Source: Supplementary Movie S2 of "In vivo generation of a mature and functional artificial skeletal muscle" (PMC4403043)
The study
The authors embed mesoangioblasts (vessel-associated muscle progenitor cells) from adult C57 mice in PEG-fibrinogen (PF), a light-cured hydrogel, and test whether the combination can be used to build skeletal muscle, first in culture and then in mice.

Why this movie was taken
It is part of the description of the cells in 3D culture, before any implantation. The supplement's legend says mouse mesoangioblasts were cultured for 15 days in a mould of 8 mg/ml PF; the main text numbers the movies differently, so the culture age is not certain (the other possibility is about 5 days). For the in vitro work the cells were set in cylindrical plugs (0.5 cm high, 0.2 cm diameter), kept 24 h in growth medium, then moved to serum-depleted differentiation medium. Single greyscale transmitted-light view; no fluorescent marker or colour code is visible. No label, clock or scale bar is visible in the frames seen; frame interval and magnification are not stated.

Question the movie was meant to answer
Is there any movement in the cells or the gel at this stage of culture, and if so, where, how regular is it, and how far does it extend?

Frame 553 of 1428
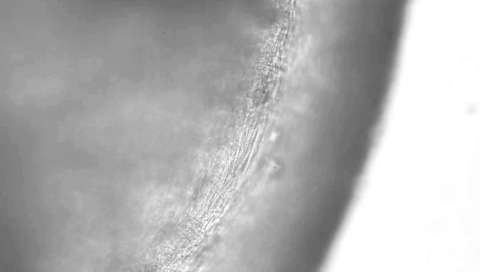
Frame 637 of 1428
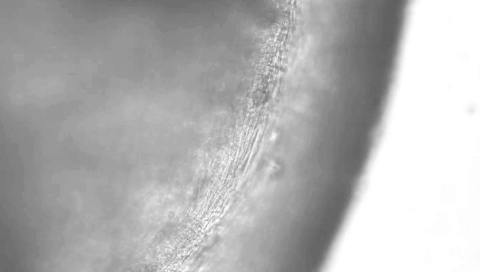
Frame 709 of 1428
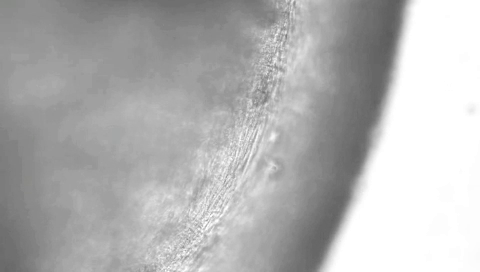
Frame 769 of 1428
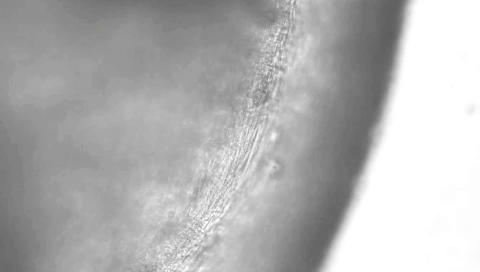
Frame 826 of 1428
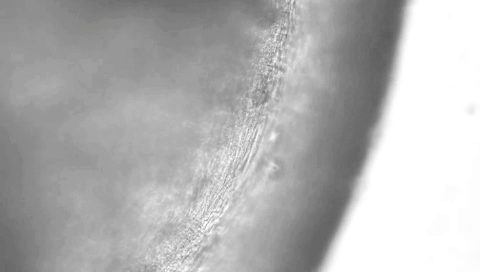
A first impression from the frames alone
After the one long hold, five strong twitches in a row are reduced and lack the slide, until a full-sized sliding twitch returns near frame 823. From frames: the event at 556 starts with a clear slide along the band, eases to about two thirds, turns more nearly straight outward and is held through 571. The next five (640, 697, 706, 772, 784) are all about half to three quarters of the largest earlier ones and nearly straight outward. The event near 823 is full-sized and slides again. The sequence suggests temporary loss of one contractile component after the hold, not random variation. Known: prolonged activation can depress later force in muscle. Inference: a subset of myotubes may have dropped out from calcium store depletion, fatigue or membrane inactivation, then recovered. Brief peaks missed by three-frame sampling could lower some values, though five in a row is less likely.

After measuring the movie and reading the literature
Run of weaker twitches follows one long contraction
In one gel plug of lab-grown mouse muscle, all five spontaneous twitches after its single long contraction were smaller and lacked a sideways slide, but with one such contraction it cannot be shown that it caused them.

What cannot be tested comes first: there is one long hold in one plug, every third frame only, and no calcium or electrical record. Cause is therefore open.

The plug of mesoangioblast-derived muscle twitches nearly as one body. Tracking the fibre band, nearby bodies and the gel margin gives 23 strong events, mostly a common shift with slight rotation. A particle in the medium stays still, so the gel moves, not the stage.

The first reader's description holds. The event at 556 starts with a slide along the band, loses most of it by 559, and is held at about two thirds size through 571. All five next events are small, 2.06, 2.33, 1.43, 1.70 and 1.49 px, with essentially no slide; at 823 a full sliding twitch of 3.40 px returns. The five average 1.80 px, the other 18 average 3.02.

How surprising this is depends on the null. Shuffling gives p about 0.002 for any five-event window, but if sizes drift slowly from event to event it rises to 0.015-0.15. Losing the slide is not special: it is absent or small in 11 of 23 events, six outside this stretch, and a run of five has p about 0.18. The small outward size is the special part, though 697 overlaps with slide-free events elsewhere.

Fatigue or depletion after the hold remains possible. Post-tetanic depression is known in living muscle, and in S3 both of the longest contractions are followed by one lower twitch. Against it, size does not recover step by step over the five; the apparent decline is not significant (p 0.175). The seven shorter multi-sample events with a successor are followed by large twitches, mean 3.25 px, although they are much briefer than the hold. S3 never shows a run of five after a long event, and its three successive weak twitches follow a pause, not a hold. S1 has no long hold among 21 events.

The account I prefer is that separate groups of myotubes join or skip a twitch, and some skipped for a while. The slide values form two clusters, S3 shows stepwise rises, and cultured myotubes elsewhere fire in partly synchronous bursts. That the groups are distinct cells is inferred, and the preference is moderate.

Sampling may hide some true peaks. Near-zero slide argues against having caught only the tail of a sliding twitch, but a sample taken during the rise could lower a value.

The source paper reports spontaneous whole-plug contraction without twitch analysis; Figures 1-4 and the Figure 1 source data contain none. The pattern is real in this movie, its cause untested, and its interest modest.

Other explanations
1. Depression caused by the hold (store depletion, fatigue, membrane inactivation), about 22%. For: order in time; 5 of 5 reduced; p 0.0001-0.009 for that position depending on serial correlation, chosen after seeing the data; in S3 both longest events are followed by a lower one; duration against next amplitude is negative in all four S3 regions, not significant (rho -0.32 to -0.45, p 0.055-0.18). Against: one hold; no graded recovery; the seven shorter multi-sample events with a successor are followed by larger events (mean 3.25, range 2.83-3.56) than single-sample events outside the window (2.88). These are much shorter, so they do not exclude a threshold.
2. Peaks missed by every-third-frame sampling, about 12% as the whole explanation. For: each of the five is seen once. Against: late samples of sliding events keep S 0.37-0.56 (136, 490, 559, 1300, 1390), the five have -0.19 to 0.09; other single-sample events were caught full-size. Counterpoint: falling samples of slide-free events also show S about 0.35 (277, 1198), so S alone cannot date a sample, and a sample on the rise (as at 409, N 0.97) could lower a value.
3. Short-interval weakening: 706 is 9 frames after 697, 784 is 12 after 772, the second smaller in 2 of 2 pairs. Main cause about 5%; cannot explain 640, 697 or 772, and gap does not predict size in this movie (rho 0.05, p 0.83).
4. Camera, stage, focus or compression artefact: under 1%.

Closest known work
Nearest in mechanism: PMC10847422 (opened, passages): post-tetanic depression of twitch force in rat soleus slow motor units; imposed tetani in live muscle. Left as new: only that a spontaneous hold in one cultured plug is followed by five small twitches.
PMC4403043 (opened): same movie, whole-plug contraction stated, not measured event by event.
PMC3579757 (opened, passages): same cells and gel, spontaneously contracting myotubes with a movie; no sequence analysis in passages read.
PMC5095645 (opened, passages): rat myotubes in 2D fire spontaneous bursts, partly synchronous, varying amplitude; supports partial recruitment, no plug mechanics.
PMC4337710 (opened, passages): human myobundles contract spontaneously and give stimulated twitch and tetanus; post-hold depression not found in passages read.
Searches showed no direct match in titles.

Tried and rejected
- Full-rate main file: not offered.
- First particle tracking missed the particle, discarded and corrected in a check.
- Slide-only blips at 241, 349, 898 could not be told from compression jumps; not used.
- Preceding pause: in S3 longer gaps go with smaller events (rho -0.61 to -0.67, p 0.002-0.005), not in the main movie (rho 0.05).
- Reading the fall within the five as progressive worsening: rejected, p 0.175.
- Left interior patch: too little texture.

